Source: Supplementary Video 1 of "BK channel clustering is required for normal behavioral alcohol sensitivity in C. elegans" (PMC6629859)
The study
The authors ask how the BK potassium channel SLO-1 takes part in the behavioural effects of ethanol in C. elegans. They compare wild-type worms with mutants in slo-1 and in genes that affect the channel's localization or amount, including ctn-1, which encodes a protein that physically interacts with SLO-1.

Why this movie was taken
It belongs to the locomotion assay. Day 1 adults are on one unseeded agar plate, filmed together through a dissecting microscope with no fluorescent marker. Copper rings embedded in the agar (dark circles) separate the genotypes: wild type (WT, top), ctn-1(eg1167) (lower left) and slo-1(eg142), a loss-of-function mutant (lower right). By the methods, ten animals go in each ring, the ethanol dose is 400 mM, and filming starts after 10 min of exposure, one frame every 500 ms for 2 min. The file has 119 frames, so its exact time span is unsure. No clock or scale bar is visible in the first and last frames.

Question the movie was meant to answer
How do worms of each genotype move in the presence of ethanol, and do the genotypes differ?

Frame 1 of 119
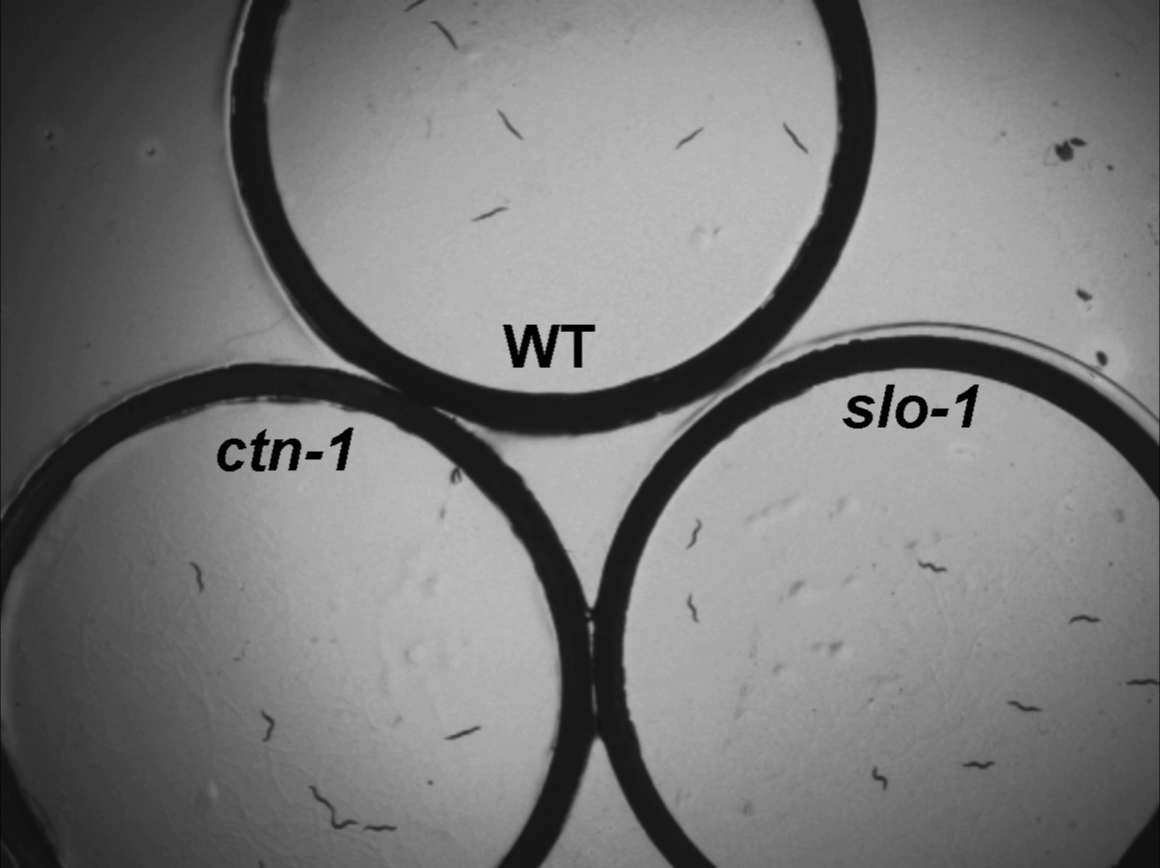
The system is the crawling circuit of adult worms: motor neurons excite body-wall muscle on one side through acetylcholine while GABA relaxes the opposite side, and a bend travelling along the body pushes the animal over the agar. SLO-1, a potassium channel opened by calcium and depolarization, sits in neurons and muscle. At presynaptic terminals it limits calcium entry and so transmitter release. Earlier work showed that ethanol increases SLO-1 opening, which should quiet these synapses and flatten and slow the bends. The comparison asks whether worms lacking working SLO-1, or the CTN-1 protein that probably helps to position it, escape that depression.

By the methods, the animals have already had about 10 minutes in 400 mM ethanol, so this is a drugged state, not a baseline. Posture already differs: wild-type worms lie almost straight, with only shallow curves, whereas most slo-1 worms hold clear S-shaped bends along the body, as a crawling worm does. The ctn-1 worms are mixed, several sharply bent and one nearly straight. This fits weaker body bending in wild type, but a single frame captures only posture; whether the bends travel and carry the worms forward must come from later frames.

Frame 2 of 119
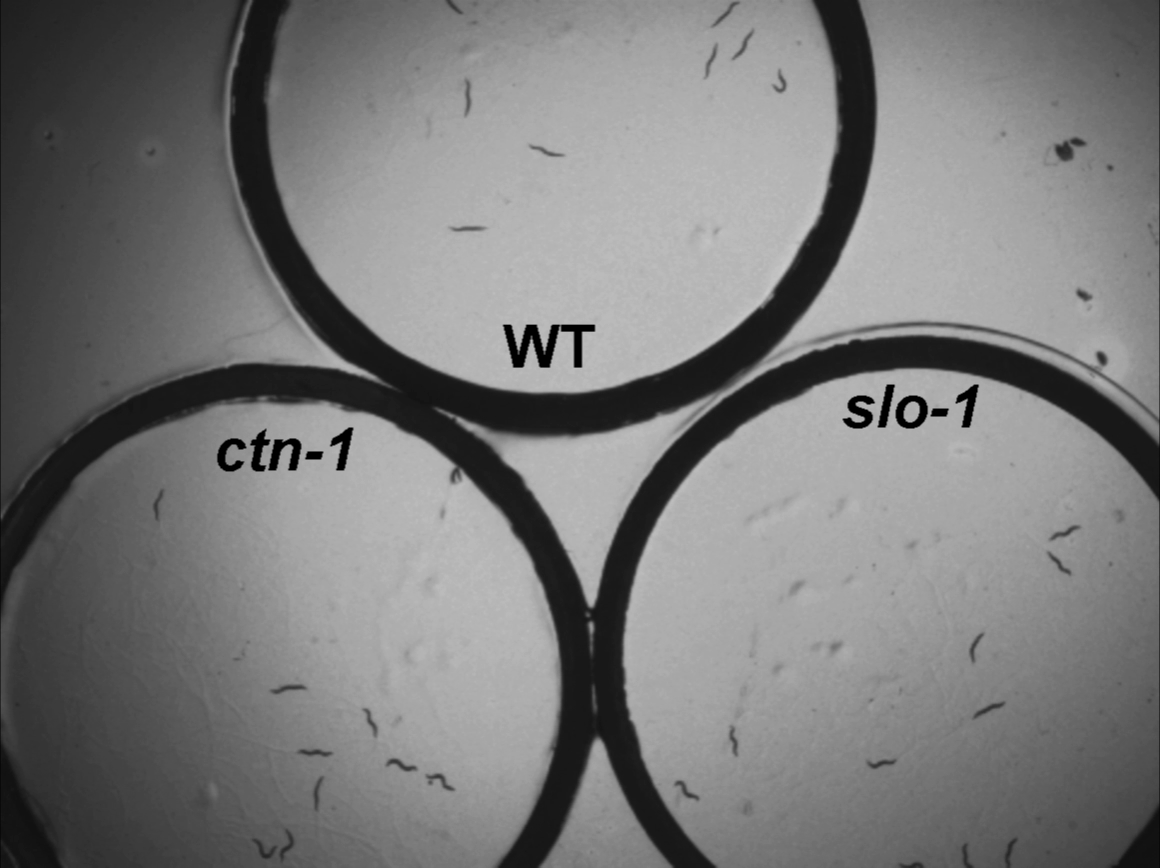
The worms cannot have crawled between these two arrangements in half a second. The two slo-1 animals nearest the ring's inner edge in frame 1 are gone, and the closest worm now is several body lengths away, whereas an undrugged adult typically covers only a fraction of a body length in that time. All three genotypes are rearranged on the same plate, so this is probably a cut between separate moments, and no speed or genotype difference can be read from it.

The new postures also soften the first note. Wild-type worms now show gentle bends and one is hooked, so their body-wall muscle still contracts unevenly between the two sides in ethanol. Some slo-1 animals hold S-shaped waves, but others are only shallowly curved; several ctn-1 animals are strongly bent. The earlier posture contrast is therefore weak evidence for SLO-1-dependent depression, and frame 1 should not serve as the starting point for tracking.

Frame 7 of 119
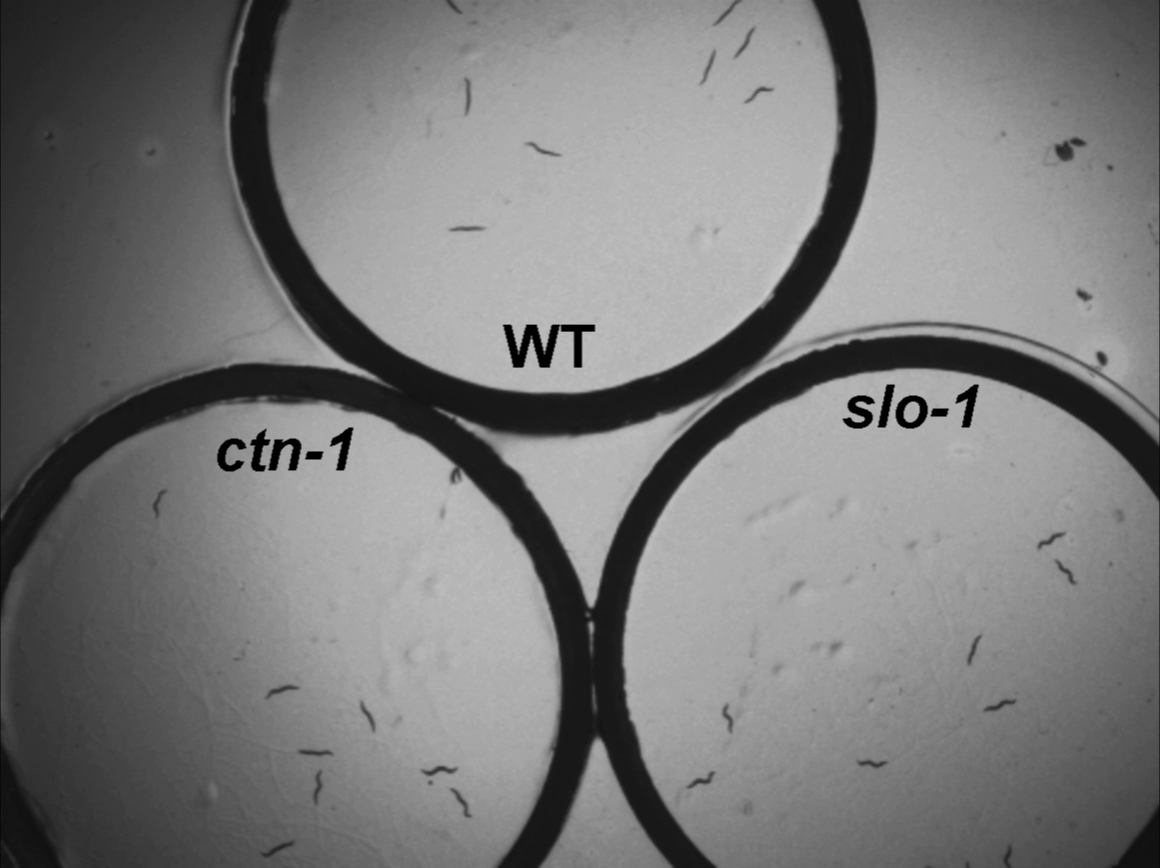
Crawling now separates the genotypes, because neighbouring frames are continuous enough to follow individuals. Most slo-1 worms keep their S-shaped bends, change their phase along the body and shift by roughly a tenth to more than half a body length over a nominal 2.5 seconds. One folds into a tight hook within about a second, then reopens on a new heading, so its muscle can still contract strongly on one side. Without SLO-1, ethanol probably has less means of damping transmitter release, though slo-1 loss also raises release by itself and there is no drug-free comparison here.

Most wild-type worms barely move, and several hold the same shallow posture. The exception is the hooked one, which straightens and shifts by over half a body length, so they are slowed but not paralysed.

The ctn-1 group is mixed: two neighbours advance about a body length or slightly less, while others stay in place. This hints at partial escape, but the interval is too short to rank genotypes.

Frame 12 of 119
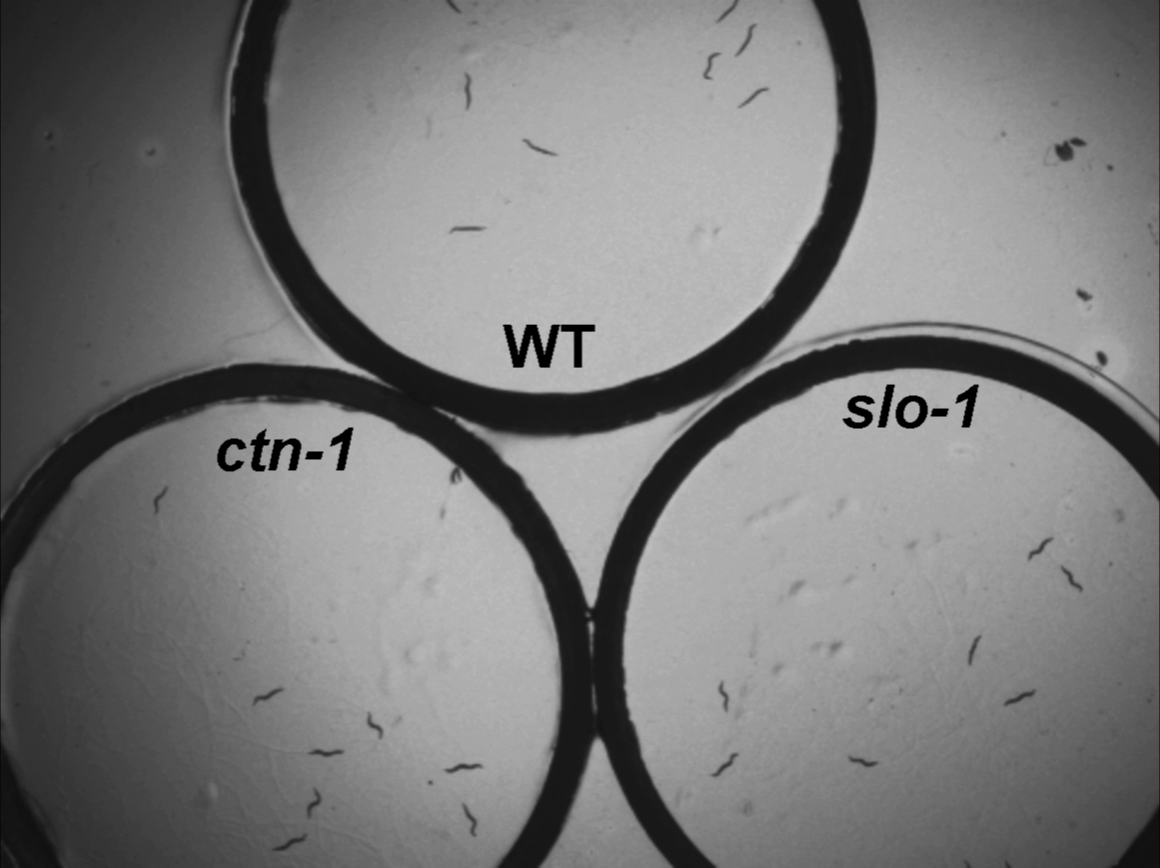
Loss of CTN-1 now looks closer to loss of SLO-1 than my last note suggested. Seven of the eight visible ctn-1 worms shift by about a third to over two-thirds of a body length in a nominal 2.5 seconds, keeping wave-like bodies, and only the isolated one near the top of the ring stays put. The slo-1 worms cover a similar range, from almost nothing to about three-quarters of a body length. Earlier work links CTN-1 to SLO-1 localization, so mispositioned channels may give ethanol less purchase on synapses or muscle, though movement alone cannot say which.

Wild-type worms still bend but hardly travel. One straight animal develops an S-shaped curve in place and the hooked one opens into a shallow arc, while another stays straight and motionless. Their muscle is therefore excitable; what probably fails is a sustained bending wave travelling along the body to produce thrust. This interval remains too short for a ranking.

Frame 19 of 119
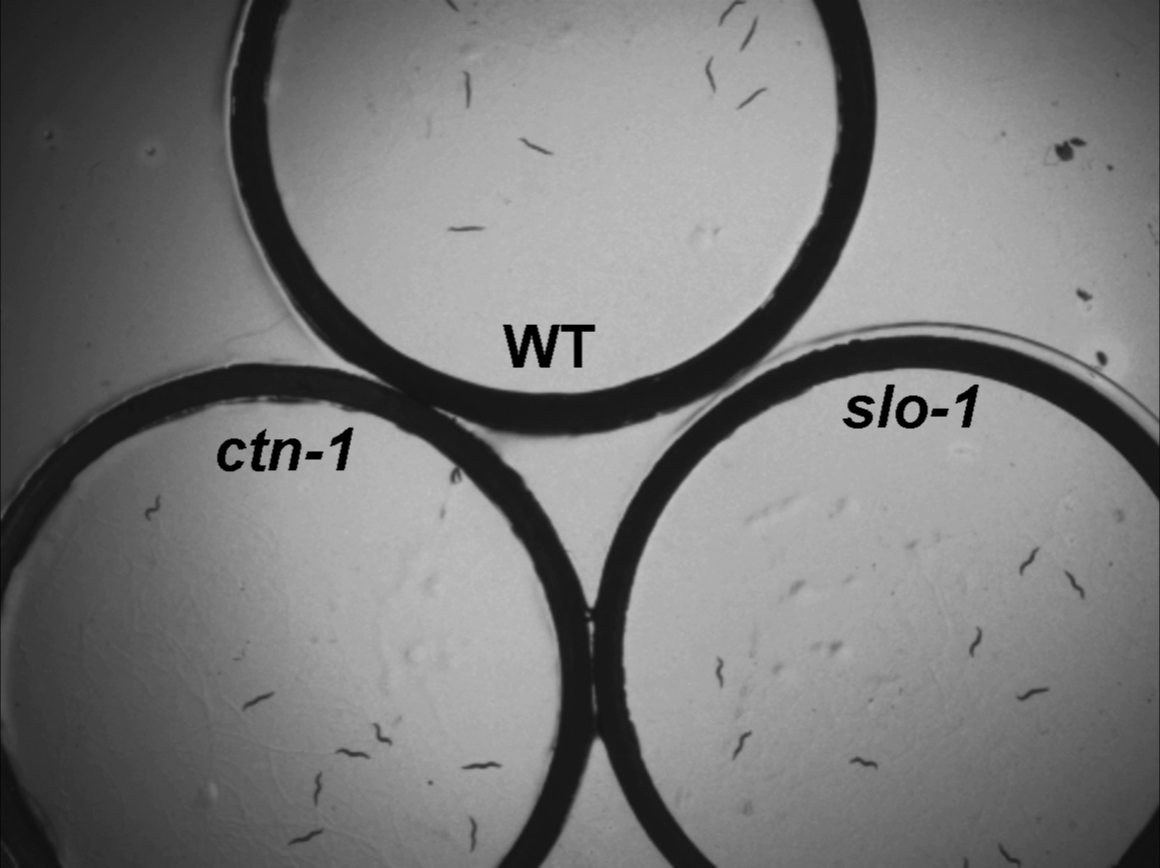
Bending waves keep producing thrust in both mutants, while wild-type muscle still bends and slowly changes an animal's heading with little forward progress. Over a nominal 3.5 seconds all eight visible ctn-1 worms shift by roughly a third to four-fifths of a body length, including the isolated one that had stayed put, which now bends sharply and advances. Its earlier stillness was therefore probably a pause rather than paralysis.

Most slo-1 worms travel comparably, and another crawls into view from the hidden part of its ring. One folds into a hook, reopens and ends almost where it began, perhaps after a brief reversal, so net displacement understates its activity.

Wild-type worms travel at most about a quarter of a body length. The S-shaped one opens through a shallow V into a gentle arc, its lower end leading, and finishes with its body axis turned by roughly 25 degrees from where it lay before bending. This is probably a slow, shallow turn, so the steering bend works although thrust is weak. Ethanol acting through SLO-1 could leave too little excitation to sustain a travelling wave, but without drug-free controls this is inference. The two mutants cannot yet be ranked.

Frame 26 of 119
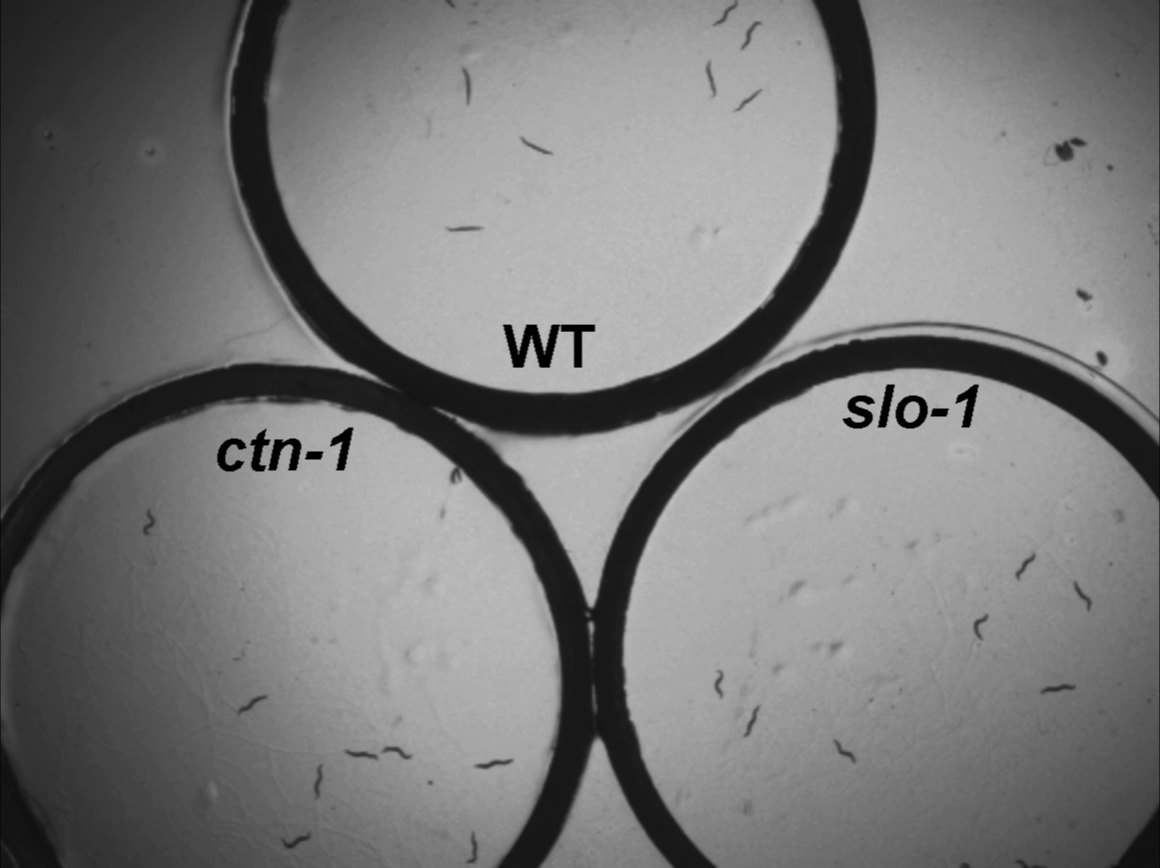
Steering and pausing now account for much of what the mutants do, so displacement varies even though their muscle keeps bending. Over a nominal 3.5 seconds, one slo-1 worm curls from an S-shape into a hook, another swings onto a new heading while advancing about half a body length, and a third shifts its bends back and forth almost in place, perhaps reversing briefly. Others crawl up to about two-thirds of a body length, and one largely leaves the view.

Most ctn-1 worms advance less than before, about a fifth to half a body length, while one swings around and moves farther, ending beside its neighbour. They keep curved, wave-like bodies, so this dip may be ordinary pausing and does not establish a ranking between mutants.

Wild-type worms again stay within about a tenth of a body length. One deepens an S-bend and a kinked neighbour relaxes into an arc, strengthening the reading that ethanol-treated muscle still contracts but bends rarely propagate into thrust; SLO-1's role in that remains inference.

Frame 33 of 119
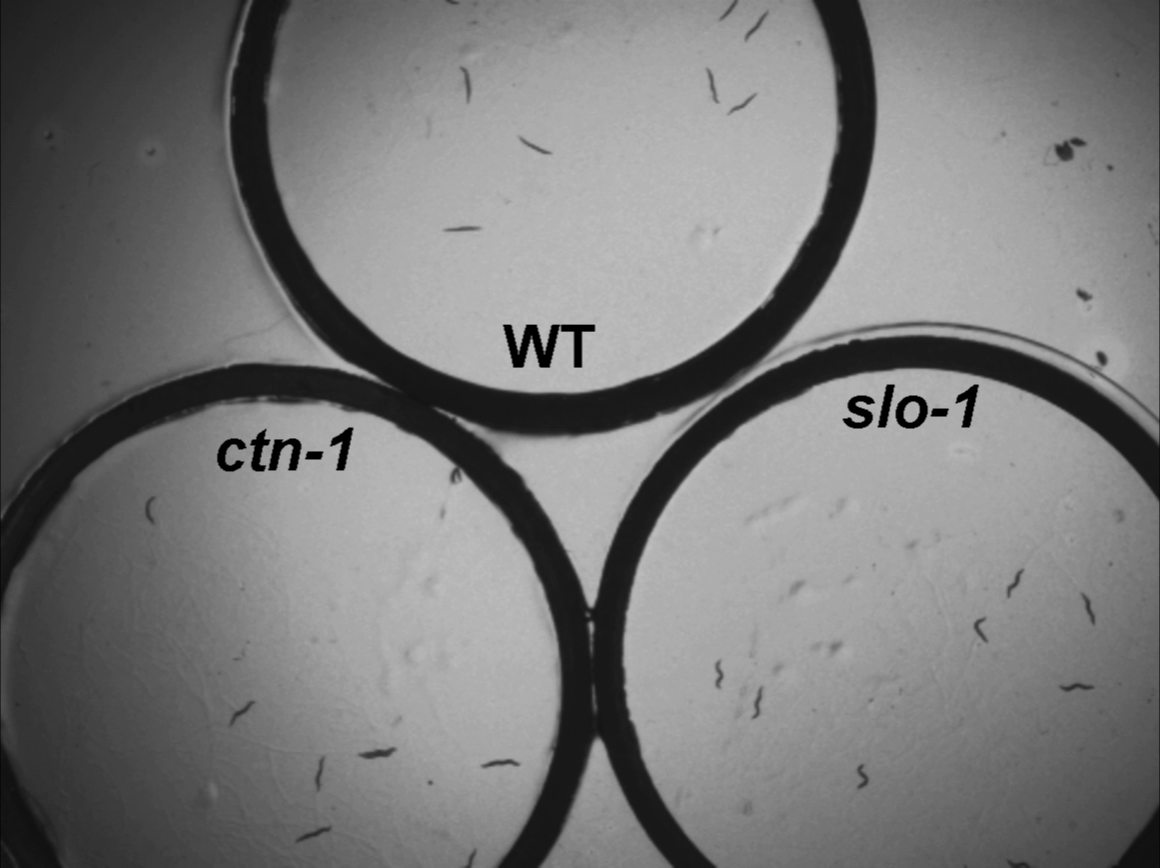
Loss of SLO-1 leaves the reorientation programme working in ethanol, along with crawling. One slo-1 worm folds into a hook midway through the nominal 3.5 seconds, then opens into an S on a new heading almost a body length away. This probably needs strong one-sided muscle contraction followed by renewed wave propagation. A neighbour stays hooked almost in place, while most others advance about a third to two-thirds of a body length.

The ctn-1 worms keep bending: the isolated one changes from a wave to a C while advancing, and others shift about a fifth to over half a body length. Two neighbours converge until they lie alongside each other, so their individual progress can no longer be separated.

Several clustered wild-type worms creep by about a fifth to a third of a body length, so "bends rarely propagate into thrust" was too strong; weak propulsion persists. The three more central worms stay almost still, consistent with uneven depression rather than paralysis.

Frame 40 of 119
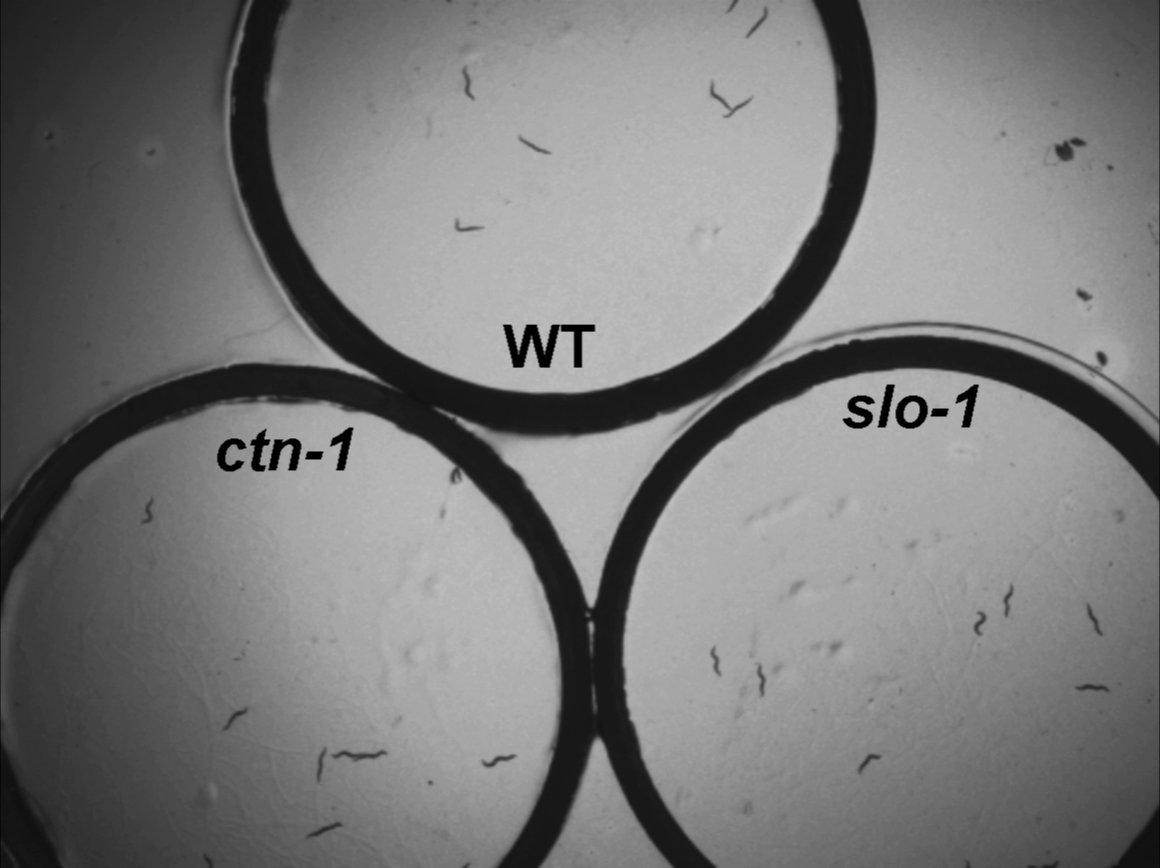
Wild-type worms can still open a reorientation in ethanol. The lowest wild-type worm, almost still until now, takes on a shallow S-wave within about a nominal 1.5 seconds and slips backward by roughly a quarter of a body length, then slides forward again and bends its leading end sharply to one side while the rest stays straight. Reversal followed by a deep turn is a known steering sequence in undrugged worms (PMC4653917), so this is probably a head bend after a brief reversal. Another kinks without travelling and the central worm hardly changes. Of two clustered worms, one bends toward its neighbour and advances nearly half a body length until they touch.

In the slo-1 ring, bends still move the body: most worms shift by about a third to three-quarters of a body length in a nominal 3.5 seconds, and the hooked one reopens into an S almost in place.

The ctn-1 worms bend as deeply but travel less. One curls into a U and reopens with almost no net progress, the isolated worm turns from C to S in place, and others move about a quarter to a third of a body length. The overlapping pair slides nearly end to end. Pausing or turning could explain this, so partial loss of ethanol resistance remains only a possibility.

